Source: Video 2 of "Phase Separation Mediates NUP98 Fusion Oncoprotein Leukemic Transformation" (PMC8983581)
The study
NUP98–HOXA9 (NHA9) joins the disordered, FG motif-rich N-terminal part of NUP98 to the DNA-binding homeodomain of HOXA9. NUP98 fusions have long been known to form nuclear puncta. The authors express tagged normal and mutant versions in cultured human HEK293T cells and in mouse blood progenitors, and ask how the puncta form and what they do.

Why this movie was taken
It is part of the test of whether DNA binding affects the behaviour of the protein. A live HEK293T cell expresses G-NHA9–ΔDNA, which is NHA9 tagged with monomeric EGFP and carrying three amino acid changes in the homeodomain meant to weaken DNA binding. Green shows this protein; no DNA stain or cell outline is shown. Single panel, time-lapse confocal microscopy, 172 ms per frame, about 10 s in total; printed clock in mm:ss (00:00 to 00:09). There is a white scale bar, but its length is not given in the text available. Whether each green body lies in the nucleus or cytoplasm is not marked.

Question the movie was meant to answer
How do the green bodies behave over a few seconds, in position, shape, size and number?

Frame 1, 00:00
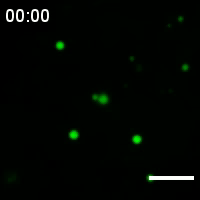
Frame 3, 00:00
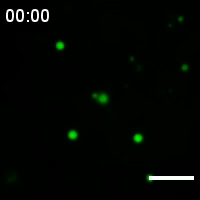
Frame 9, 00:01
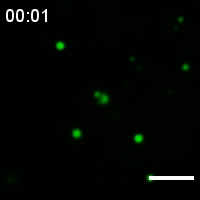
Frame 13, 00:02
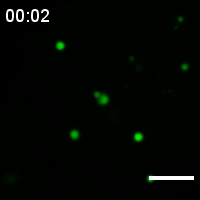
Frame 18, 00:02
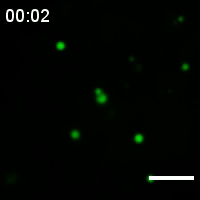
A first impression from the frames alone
Long side-by-side wait, then closure and rounding within about four seconds. Seen: the two bodies keep separate peaks and a notch for nearly five seconds (frames 1-29) while pivoting and moving together. They then close steadily from about frame 30, become one egg shape by frames 43-47, and look nearly round by frames 54-55. Established: once a neck forms between simple liquid drops, surface tension widens it at once, so a long wait followed by quick closure suggests a separate rate-limiting step before neck opening. Inference: the step could be drainage of a thin gap, a less mobile FG-rich surface, or chromatin trapped between the bodies. Weakened DNA binding would then allow meeting, but something else would gate merging. True contact before frame 30 is not proven, because the bodies could sit at different depths.

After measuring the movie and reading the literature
Droplets linger side by side, then merge
In one filmed pair, two droplets of a leukaemia fusion protein that binds DNA poorly sat side by side for three to five seconds and then merged in about two seconds, but the movie cannot show whether they were touching while they waited.

Untested first: whether the droplets touched during the wait, and what held them apart. One optical section of one pair cannot decide either.

When two simple liquid drops touch, surface tension should open a neck at once. The first reader saw a pair wait nearly five seconds, then merge, and proposed a separate gate. The sequence is there, in one pair. Separation holds at 8.2 px (about 0.9 µm, inferred scale) for frames 1-17 while the pair swivels, narrows slowly over frames 17-29 (-0.44 px/s), then quickly over frames 29-42 (-1.15 px/s). The notch is gone by frame 37, and aspect ratio falls from 1.73 to about 1.2 in some two seconds. A still neighbour is stable. Two points go against the reader: narrowing starts about two seconds before the stated release, and the partners' shared motion is weak (step correlations 0.55 and 0.15).

Merging, rather than one body hiding behind the other, is well supported. The final radius exceeds the larger partner's (4.92 against 4.20 px), and simulated merging with a focus change comes closer in area and brightness than a tilting intact pair. The match is imperfect: modelled widths and brightness ratios are lower than seen, modelled total signal is higher, and the focus change is required, not independently known.

Contact is undecided. The modelled touching distance equals the observed one, yet the notch fits anything from slight overlap to a gap of about 0.1 µm. In movie 3, the only other movie of this construct, one pair's gap shrinks unevenly over 100 s before merging. So 2 of 2 measured ΔDNA pairs narrow slowly first, favouring slow closing of a gap (or an early neck) over a fixed docked state. By eye, NUP98-N droplets also linger, at 5-minute sampling, while NUP98-LNP1 shows no clear wait. DNA-binding NHA9 movies were only sampled.

The paper shows this event in Fig. 2D, still unmerged at 5 s, and movie 3 in Suppl. Fig. 2B, as evidence of fusion; the delay is not discussed in passages read. The nearest known result is paired motion of nucleoli before coalescence; chromatin and sticker-bond barriers have been simulated, and weaker DNA binding frees Hes.a condensates to fuse. What is left as new is a seconds-scale timing for one pair. A distinct neck-opening barrier remains possible, about 17%.

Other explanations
1) True contact from frame 1 with a separate barrier to neck opening (first reader). For: separation equals the modelled touching distance for about 3 s; radial jitter (0.29 px) is below sideways jitter (0.75 px). Against: contact unresolved; narrowing starts near frame 17; co-motion weak. Needed test (3D contact, waiting-time distribution) cannot be run; n = 1. About 20%.
2) Two intact bodies stacking in depth. Against: the tilt simulation started out of focus gives, near end-on, area 60-68 px, total about x0.89, peak at most x1.27; observed 109 px, x1.3, x1.5. Focus change during tilt was not simulated jointly. About 5%.
3) A depth gap until about frame 30, then approach and merging. For: the pair changes depth. Not excluded; counted within the slow-gap reading.
4) Neck open but unresolved from about frame 17-20, one slow viscous merging. For: smooth narrowing, shallow notch. Not excluded; counted within the 65%.
5) Compression, drift or bleaching. Against: stable neighbour. Below 2%.
Small remainder: unknown causes.

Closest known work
Nearest: PMC6879204 (opened): human nucleoli about to fuse move slowly and in correlated fashion for tens of minutes before coalescence. Same: paired pre-fusion phase in living cells. Different: nucleoli, minutes to hours. Left as new here: only the seconds-scale timing for one NUP98-HOXA9 ΔDNA pair.
PMC8613291 (opened): simulated chromatin network gives about a 7 kBT barrier to nucleolar coalescence. Different: simulation, specific chromatin binding.
PMC7946874 (opened): Hes.a DNA-binding mutants form larger puncta that fuse visibly. Same effect of DNA binding; no waiting time in passages read.
PMC11788481 (opened): long-lived sticker bonds arrest simulated fusion; no cell data for this protein.
PMC11243323 (opened): long coalescence of macroscopic drops at liquid interfaces; analogy only.
PMC8514506 (search abstract only): shear relaxation governs condensate fusion.

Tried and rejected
Early fits (a check frames 1-4; all of) used a misplaced crop and were replaced by a check. First simulations used radii too small for touching spheres and were replaced by a check. Stacking without fusion rejected by tilt simulation. Bleaching and drift rejected. A single constant closing speed fits worse than two. Rigid co-motion of the pair was not supported. Movie 3 gap measurement failed once, then ran to frame 11 and stopped when the rings overlapped. No rounding time constant is reported because the clean fit's printout was cut off.

